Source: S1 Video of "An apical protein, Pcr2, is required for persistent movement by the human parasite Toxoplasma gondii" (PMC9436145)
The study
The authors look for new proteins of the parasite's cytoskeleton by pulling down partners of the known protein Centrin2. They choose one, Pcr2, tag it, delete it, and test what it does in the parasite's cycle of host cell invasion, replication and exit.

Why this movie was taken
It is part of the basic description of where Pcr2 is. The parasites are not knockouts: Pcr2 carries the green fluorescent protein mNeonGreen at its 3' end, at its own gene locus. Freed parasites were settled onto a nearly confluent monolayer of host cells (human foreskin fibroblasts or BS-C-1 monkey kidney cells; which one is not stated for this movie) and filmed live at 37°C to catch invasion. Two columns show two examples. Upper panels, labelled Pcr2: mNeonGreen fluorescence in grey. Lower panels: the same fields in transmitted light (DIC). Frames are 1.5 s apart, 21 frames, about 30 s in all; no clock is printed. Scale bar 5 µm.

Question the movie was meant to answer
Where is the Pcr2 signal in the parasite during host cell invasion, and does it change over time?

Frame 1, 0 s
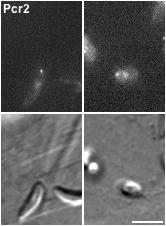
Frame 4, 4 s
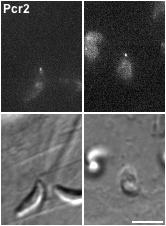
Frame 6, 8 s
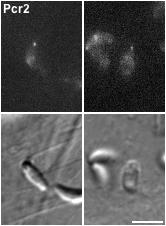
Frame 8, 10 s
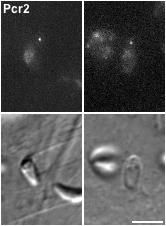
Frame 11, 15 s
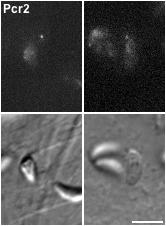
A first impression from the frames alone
Body-signal centre is held back from the apex during the pause, then recovers its original spacing. Seen: the body signal has a fairly discrete maximum. By eye it lies about 2 µm behind the Pcr2 spot before entry (0-6 s), about 3 µm or more behind it while progress is slow (10-18 s), and about 2 µm behind again by 24-28 s. The notes describe a forward shift, but not that the spacing was short to begin with, widens and then returns. Established: tachyzoites pause partway through entry and the nucleus is an obstacle at the junction. Inference: the apex goes through while a bulky internal compartment is dammed behind the constriction, then slips through, a reversible stretch of the cell interior. Tilt of the front half could mimic part of this, and the signal could be autofluorescence.

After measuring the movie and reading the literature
Parasite's glowing interior lags its tip during entry
In one of two Toxoplasma parasites filmed while entering host cells, the brightest part of the body glow appears about 3.5 instead of 2 micrometres behind the tip for some ten seconds and then returns, but the film cannot tell whether anything inside truly moved.

First, what counts against a general claim: the change is seen in 1 of 2 invading parasites, and the film has no 3D, no nuclear or junction marker and no untagged control. The cause is therefore untested.

When Toxoplasma enters a cell, its tip goes first and the rest follows through a tight ring. In the left parasite the projected distance from the apical Pcr2 spot to the brightest part of the body is 2.1-2.6 µm before entry, 3.1-3.6 µm in frames 7-14 and 1.8-2.15 µm in frames 17-20. Scatter is at most 0.2 µm, so the observation is real. Its link to the pause is weaker. The spacing opens during the fast first step (frames 5-7), is held while the apex is slow, and recovers while it is still slow; correlation with apex speed is not significant (p 0.13).

The second invader stays near 2 µm from frame 6, and its share of haze near the tip is steady although it moves slowly throughout. A non-invading neighbour also stays at 2.05-2.4 µm in five frames.

Did something inside move? While the spacing is wide, the region behind the tip dims by half and the blob is broader, lying in the outer, obliquely viewed body. Haze in a thick outer body, with a thin front, could create a new maximum there. Projection models with a weak feature do this readily. With a strong feature fixed near 2-2.6 µm, most settings do not, but 24 of 324 do, mainly with a very thin front. The pre-entry profile favours a strong feature, and the maximum travels inward smoothly, faster than the apex, in frames 15-17; these favour real displacement. I put a change of the maximum's identity at about 50% and real displacement at about 35%.

The nucleus is not shown. The bright region lies about 30% back, forward of where a nucleus is expected, though the paper's schematic draws the nucleus outside the junction at mid-entry. The paper's fixed half-entered parasite has weak signal on both sides of the ring and no mass behind it. The paper uses the movie only to show that Pcr2 stays apical.

The nearest work, PMC6893294, already reports the pause with a third of the body inside and the nucleus squeezed through; PMC5101828 shows a compressed front and swollen rear in a mutant. What remains new is one projected distance in one cell. Imaging many entries in 3D with organelle and junction markers would decide.

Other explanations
1. Real displacement of front-third contents relative to the apex in this one cell (about 35%). For: smooth motion of the maximum, faster than the apex, in frames 15-17; strong-feature models mostly stay near 2-2.4 µm; about 2 µm recurs before, after, in the neighbour and in the second invader. Against: 0 of 1 other invaders; broader blob; fixed-feature models with a thin front reproduce it; the model with a feature shifted 1 µm back gives only 2.6-3.3 µm for contrast 1-2 at 0-50 degrees; no significant link to apex speed.

2. Front-end tilt making the 2 µm values too short (about 7%). Against: body lies about 7 µm long in plane before entry, sharp spot, 2 µm recurs elsewhere.

3. The nucleus, dammed at the junction, is the bright body (about 5%). For: the paper's own schematic draws the nucleus just outside the junction in a half-entered parasite (Fig 11), and a pause with about 1/3 inside is published. Against: no marker; the pre-entry maximum lies about 30% back, further forward than expected of a nucleus (general knowledge).

4. Noise, bleaching or channel delay (about 3%). Against: scatter at most 0.2 µm, one channel.

Tagged protein versus autofluorescence: untested.

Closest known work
PMC6893294 (text passages opened; figures not viewed) is nearest. Wild-type Toxoplasma enters fast, pauses briefly with about 1/3 of the body inside, then speeds up; the nucleus is squeezed through the junction and proposed as the obstacle, with live nuclear imaging. Same: fast-slow-fast entry and bulky contents resisting. Differs: no apex-to-compartment distance that widens and recovers in the passages read. What is left as new is only that projected distance in one unmarked cell.

PMC5101828 (opened): MyoA-null parasites in host ruffles show a compressed front and a swollen outer rear. Same: thin front, thick rear. Differs: mutant, often failing entry.

PMC4316648 (opened): apex and RON2 junction tracked during entry; no interior spacing in the passages read.

PMC8206130 (Plasmodium, lattice light-sheet): search hit only, not opened.

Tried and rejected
- Fit noise: at most 0.2 µm. Smoothing: 1.5 and 2.5 px agree except frame 21; centroid follows the same course except frames 15-16.
- Saturation and bleaching: not the cause.
- My own earlier claim that a strong fixed feature cannot reach 3.3 µm: too strong. A wider grid found 24 of 324 settings at or above 3.1 µm, so I lowered real displacement from about 50% to 35%. The first model was superseded.
- Link between spacing and apex speed: not significant.
- Repeat in the second invader: distance and haze share both negative; its frames 2-5 are unreliable because it is seen end-on.
- Neighbour frame 21 (3.8 µm): spot amplitude only 12, discarded.

